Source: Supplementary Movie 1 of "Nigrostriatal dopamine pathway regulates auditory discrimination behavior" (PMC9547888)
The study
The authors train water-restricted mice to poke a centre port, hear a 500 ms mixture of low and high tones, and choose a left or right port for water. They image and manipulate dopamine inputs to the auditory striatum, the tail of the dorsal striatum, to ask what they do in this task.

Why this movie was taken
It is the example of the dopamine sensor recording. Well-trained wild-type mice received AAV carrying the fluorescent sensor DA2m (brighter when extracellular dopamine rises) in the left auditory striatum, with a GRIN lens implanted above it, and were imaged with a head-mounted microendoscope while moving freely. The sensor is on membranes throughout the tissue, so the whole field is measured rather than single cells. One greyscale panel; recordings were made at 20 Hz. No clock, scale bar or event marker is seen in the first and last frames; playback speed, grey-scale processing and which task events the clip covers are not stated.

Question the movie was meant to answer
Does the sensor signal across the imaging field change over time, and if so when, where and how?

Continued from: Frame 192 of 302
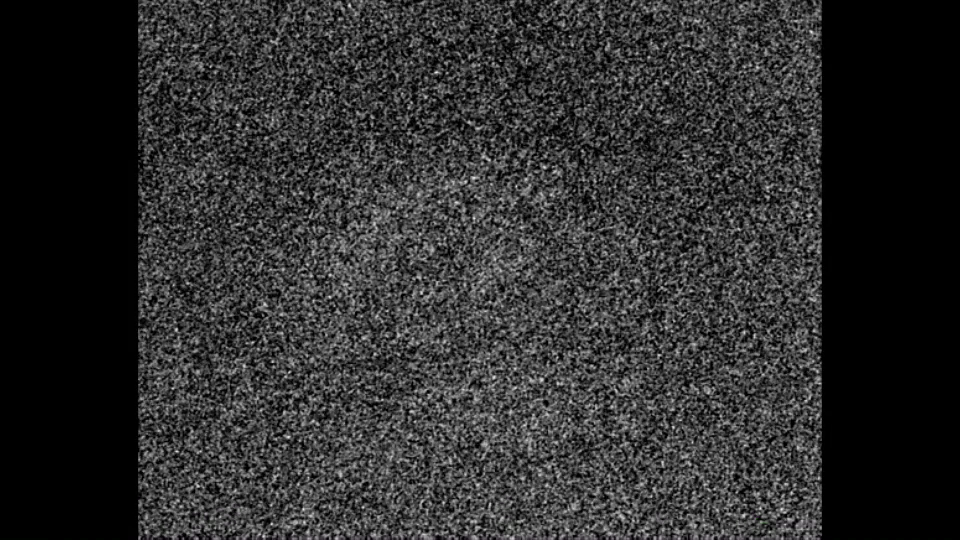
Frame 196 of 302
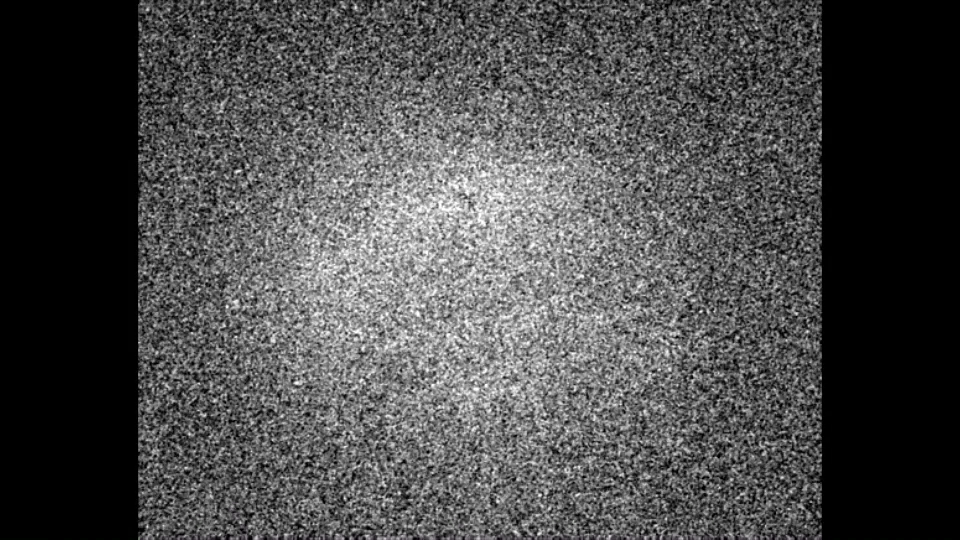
Dopamine axons in the striatal tail probably drive the fifth release into a full surge, so the last note caught its early rise rather than a modest pulse. DA2m fluorescence climbs in three fresh samples, about 0.15 s at 20 Hz: one step, a repeated sample, a similar step, then a smaller gain. Release still exceeds uptake and diffusion, but the smaller last gain suggests the pool is nearing its peak; almost no tissue reaches the display ceiling, so saturation does not explain the slowing.

The central neuropil toward one side gains most and becomes brightest, while tissue on the opposite side of the centre rises less. This could reflect denser release, or uneven sensor and lens collection. The margins brighten too, though less, so the release is again shared across the field. Fine fixed markings do not shift, which argues against sideways movement; a focus change remains possible, and no behaviour identifies the trigger.

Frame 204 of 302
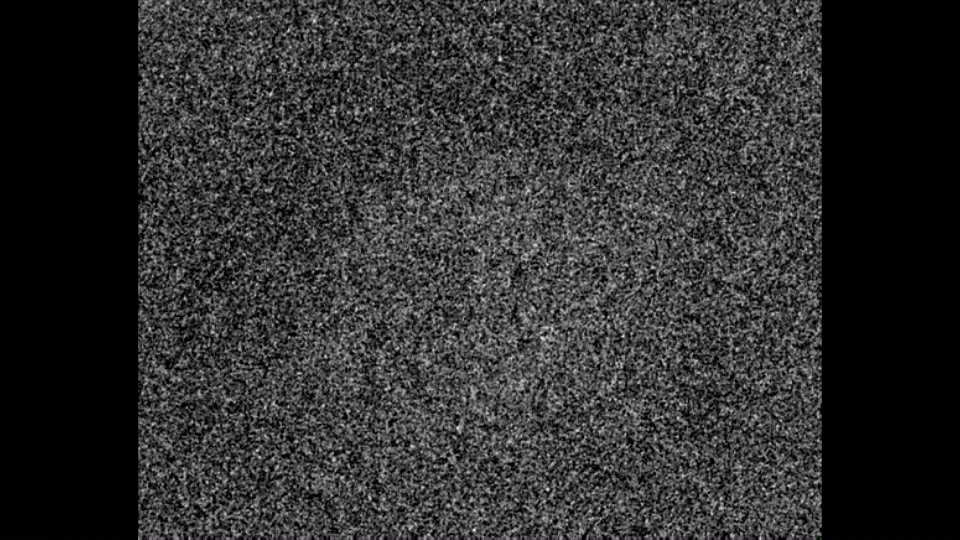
The fifth dopamine release has probably passed its peak, with axon firing stopping or slowing while transporters and diffusion drain the pool. DA2m fluorescence holds across one repeated sample, with no further gain, then steps down without rebound until only a trace of glow remains over the central neuropil. This supports the last note's hint that the pool was nearing its maximum.

The decline is broad, and the margins dim too, more modestly. The side of the centre that gained most loses most and ends darkest, leaving the faint residue toward the opposite side, much as in the third pulse. That repeat fits tissue where release stops earlier, or where strong sensor signal makes every swing larger. Fine fixed markings stay in place, so a sideways tissue shift is not the reason.

Nearly all the signal goes within about 0.25 s in real time, again outrunning DA2m's off-rate. Clearance alone therefore cannot explain it unless the clip is sped up; a focus change or baseline subtraction may add to it.

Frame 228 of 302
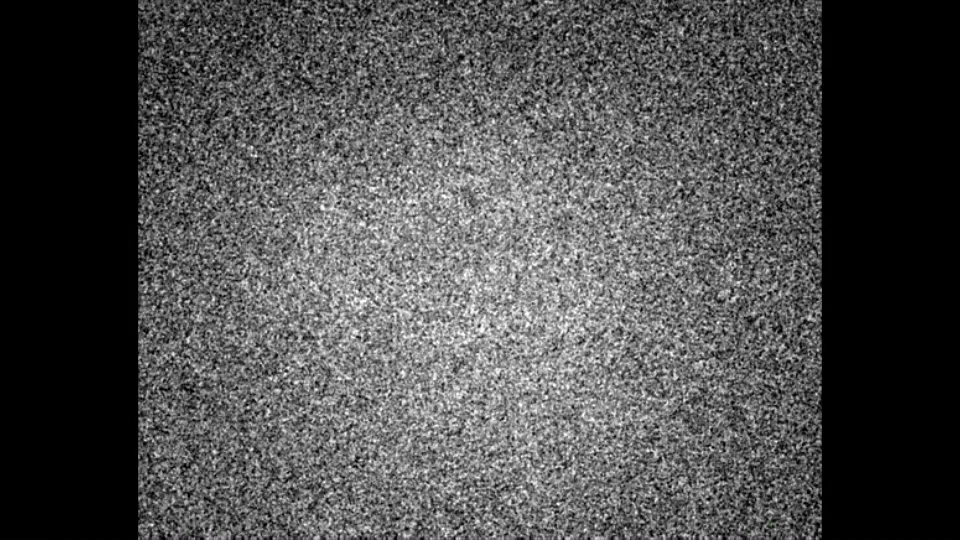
Dopamine axons in the striatal tail probably fall quiet, release a weak pulse, then drive a sixth, much larger surge. DA2m fluorescence first drops well below the faint residue in the last note, so that residue was not the floor. It recovers to a moderate central glow, falls back part-way, then climbs strongly in about 0.25 s if played in real time; its peak may still lie ahead.

The weak pulse and the surge could be two bursts, the second adding to dopamine not yet cleared from the first. However, the dip between them takes only about 0.13 s, far quicker than DA2m's off-rate.

The lows again darken most on the side of the centre that gained most in the fifth release. The opposite side leads the weak pulse and keeps more signal through the dip, and the darker side then catches up during the surge, as in the fourth release. The margins brighten too, though less, and fine fixed markings stay in place, favouring shared release with some difference in timing over a sideways shift; a focus change is not excluded.

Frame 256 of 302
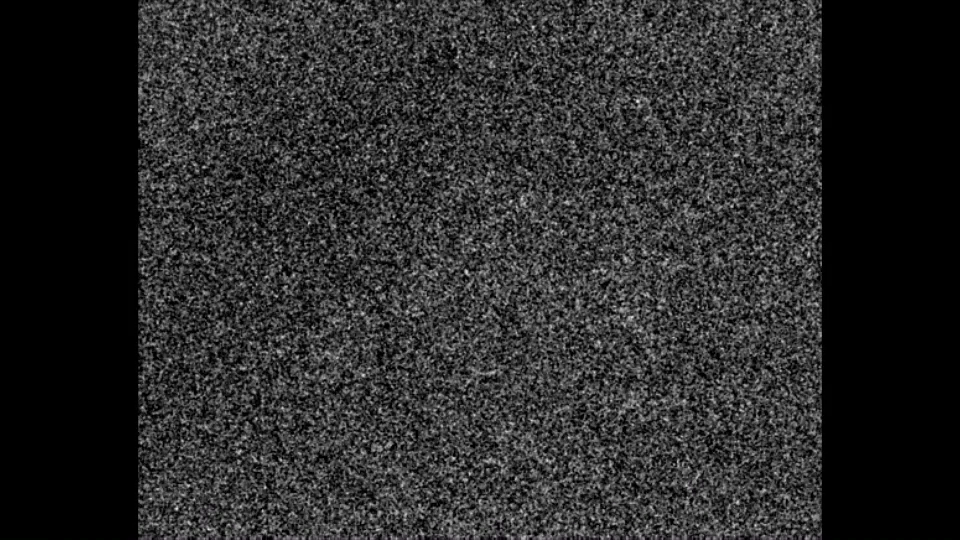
Dopamine axons in the striatal tail probably carry the sixth surge to a strong peak and sustain it, before release falls behind uptake and diffusion. DA2m fluorescence rises further from the last note, stays high over the central neuropil for about 0.2 s if played in real time, then drops to a moderate glow. It rebounds briefly and settles into a shelf that lasts about 0.4 s in all before a second drop brings the centre down to the level of the margins.

The rebound and shelf could reflect continued low-level release that then stops, as proposed after the fourth pulse. The whole fall takes about 0.6 s, closer to DA2m's off-rate than most earlier collapses, and fine fixed markings show no shift of the tissue, so movement is not needed to explain it.

The tissue brightest at the peak ends slightly darker than the margins, with a faint residue on the opposite side of the centre. This again fits one strongly responding or best-collected region; the true baseline remains unknown.

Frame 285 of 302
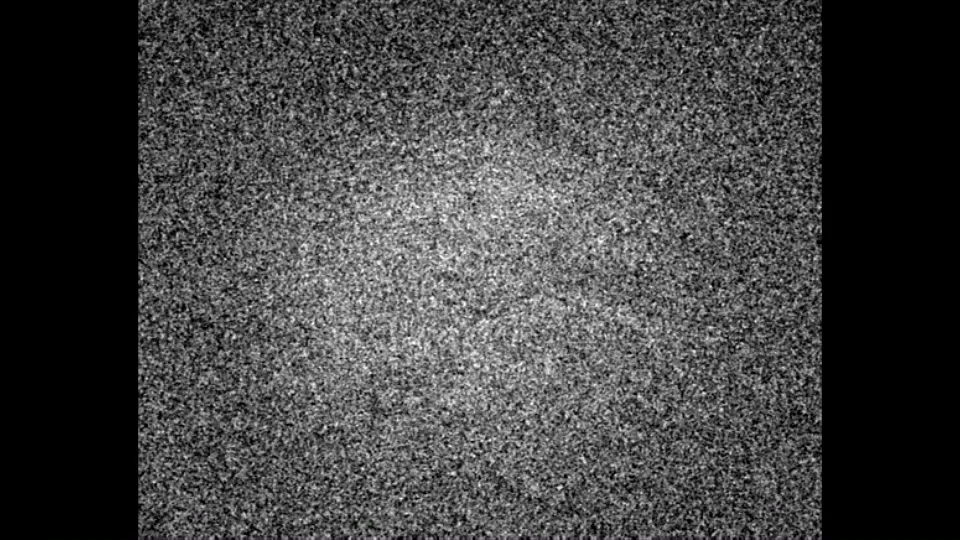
Dopamine in the striatal tail probably keeps draining before the axons launch a seventh broad surge. DA2m fluorescence over the central neuropil drops sharply just after the last note, so that level was mid-fall, not the floor. It then deepens more slowly, and the centre stays below the margins for about 0.6 s if played in real time. That long trough could be the resting pool shown against a high display reference, or a pause in tonic firing; the movie cannot separate them.

The darkness starts on one side of the centre and extends across it as the opposite residue fades, again suggesting staggered decline or uneven sensor collection. Fluorescence then recovers slowly, climbs steeply, pauses briefly on a shoulder and continues to a bright central pool, about 0.5 s after the floor. Sustained or repeated firing would fit this stepped build-up, and the peak may lie ahead.

The formerly darkest tissue gains most. The margins change little in the final step after the shoulder, in line with their weak response throughout, so the rise is centred on the best-responding or best-collected tissue.

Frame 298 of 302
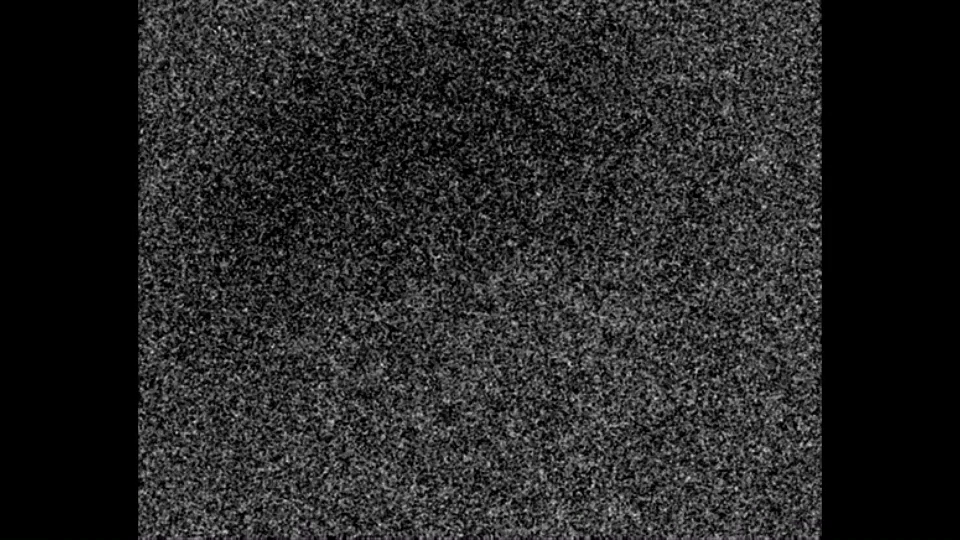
Dopamine axons in the striatal tail probably bring the seventh surge to its crest just after the last note and hold it briefly, before firing wanes and uptake and diffusion empty the pool. DA2m fluorescence rises one more step, stays high over the central neuropil for about 0.17 s if played in real time, then falls without rebound until the centre is darker than the margins. Release probably balances clearance during the plateau, which lies below the display ceiling and so is a real feature of the signal.

The fall gathers speed. Centre and margins dim together throughout, as shared clearance predicts, with the centre losing several times more; the tissue that swings most in other surges again ends darkest, marking the strongest-responding or best-collected region.

Losing the whole signal in about 0.25 s again outruns DA2m's off-rate, so a pause in firing alone cannot explain it. Fine fixed markings stay in place, so sideways movement does not either; sped-up playback, focus change or display processing remain. The repeated surges are still only probable dopamine release without a control sensor or task markers.

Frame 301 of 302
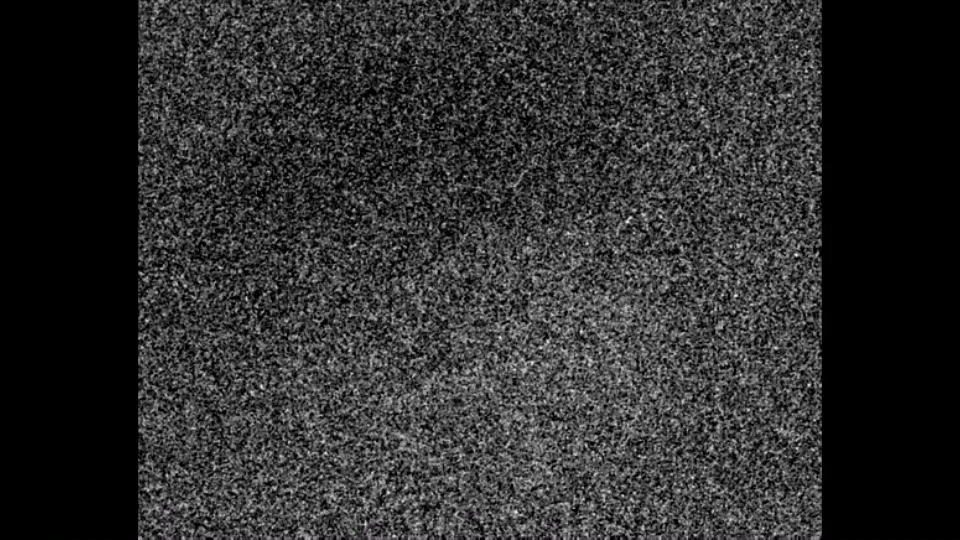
Extracellular dopamine in the striatal tail probably stops falling here and may just be starting to rise again. DA2m fluorescence is unchanged across a repeated sample and stays low in the next. In the last sample it brightens modestly and by nearly the same amount on both sides of the centre, with a smaller gain at the margins, so a small shared release would fit.

The pattern still looks one-sided, because the side that was less dimmed starts higher and now stands above the margins, while the other remains the darkest tissue. This resembles the early fourth release in appearance, but the gain itself gives no sign that one side leads; black clipping may hide a little of the change in the darkest patch.

The gain rests on one fresh sample, about 0.05 s at 20 Hz, so it could be a fluctuation rather than an eighth surge. Its fast onset suits the sensor, but neither its peak nor any linked behaviour is shown.

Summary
Dopamine axons release transmitter from many varicosities in the auditory striatum. Uptake and diffusion clear it, and the shared pool tunes spiny projection neurons through D1 and D2 receptors. DA2m reports this pool on membranes throughout the neuropil. The clip holds 201 fresh samples, about 10 s at 20 Hz, and the tissue shows seven broad surges of sensor signal, probably repeated bursts of axon firing. They peak near 0.3, 0.8, 2.6, 4.4, 6.5, 7.7 and 9.5 s (frames 10, 25, 79, 132, 196, 231 and 286), at irregular intervals of about 0.5–2.2 s, with weaker rises between them (frames 163, 180 and 216). Most rise within 0.1–0.3 s, as a fast sensor should. Between surges, the central neuropil often falls below the margins, as in frame 1, once for more than 1 s. Most surges lose half their height in 0.2–0.35 s, against a DA2m half-decay of about 1.3 s in cultured cells [PMC7672611]. Fine fixed markings in the tissue shift by no more than about 0.3% of the field width during the surges, so sideways movement is not the cause, unless it was corrected before export. Sped-up playback is a likely reason for the fast falls; focus change and display processing remain possible. The clip ends low, with a slight shared rise.

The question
Yes, the sensor signal changes repeatedly, so the movie clearly answers when and where brightness changes, but only partly whether dopamine does. Frame 1 shows a dark centre, frame 31 a moderate glow after the second surge, frame 127 a bright fourth surge, frame 204 the collapse after the fifth, and frame 301 a low, uneven field. The surges are broad and graded, strongest centrally and weaker at the margins, which follow the centre closely in time; there are no discrete spots or proven travelling front. Uneven expression and lens collection could set that pattern. In other work, dopamine in the striatal tail rose with movements toward the opposite side during an auditory choice task [PMC12310545], so turns are one candidate trigger. Without a confirmed time base or event markers, this movie cannot link any surge to the cue, choice or reward.

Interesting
First, one side of the centre usually swings most, and the sides sometimes fall out of step: one brightens while the other stays dark (frames 106–124), and the order reverses near frame 163. Release may be staggered or locally denser. Tissue shift is unlikely, but clipping at black and uneven sensor expression keep confidence low to moderate. Unclipped regional traces, an expression map and a dopamine-insensitive sensor would test this.

Second, the centre drops below the margins between surges (frames 1, 51, 154), and the field turns almost uniform each time the centre passes the margins' level (frames 69, 163, 181). This points to a baseline-subtracted display, with fairly high confidence, so the dark phases mean signal below a reference, not absent dopamine. Whether they include pauses in tonic firing is open. Raw fluorescence, a D2 antagonist that blocks the sensor and brief axon silencing would set the floor.

Third, two declines have a shelf with a small rebound before a sharp drop (frames 141–154, 241–256). Low-level release may outlast the main burst; confidence is low to moderate, as the abrupt drops outrun the sensor. Simultaneous axon calcium imaging, uptake blockade and a stated frame interval could separate release, clearance and playback effects.

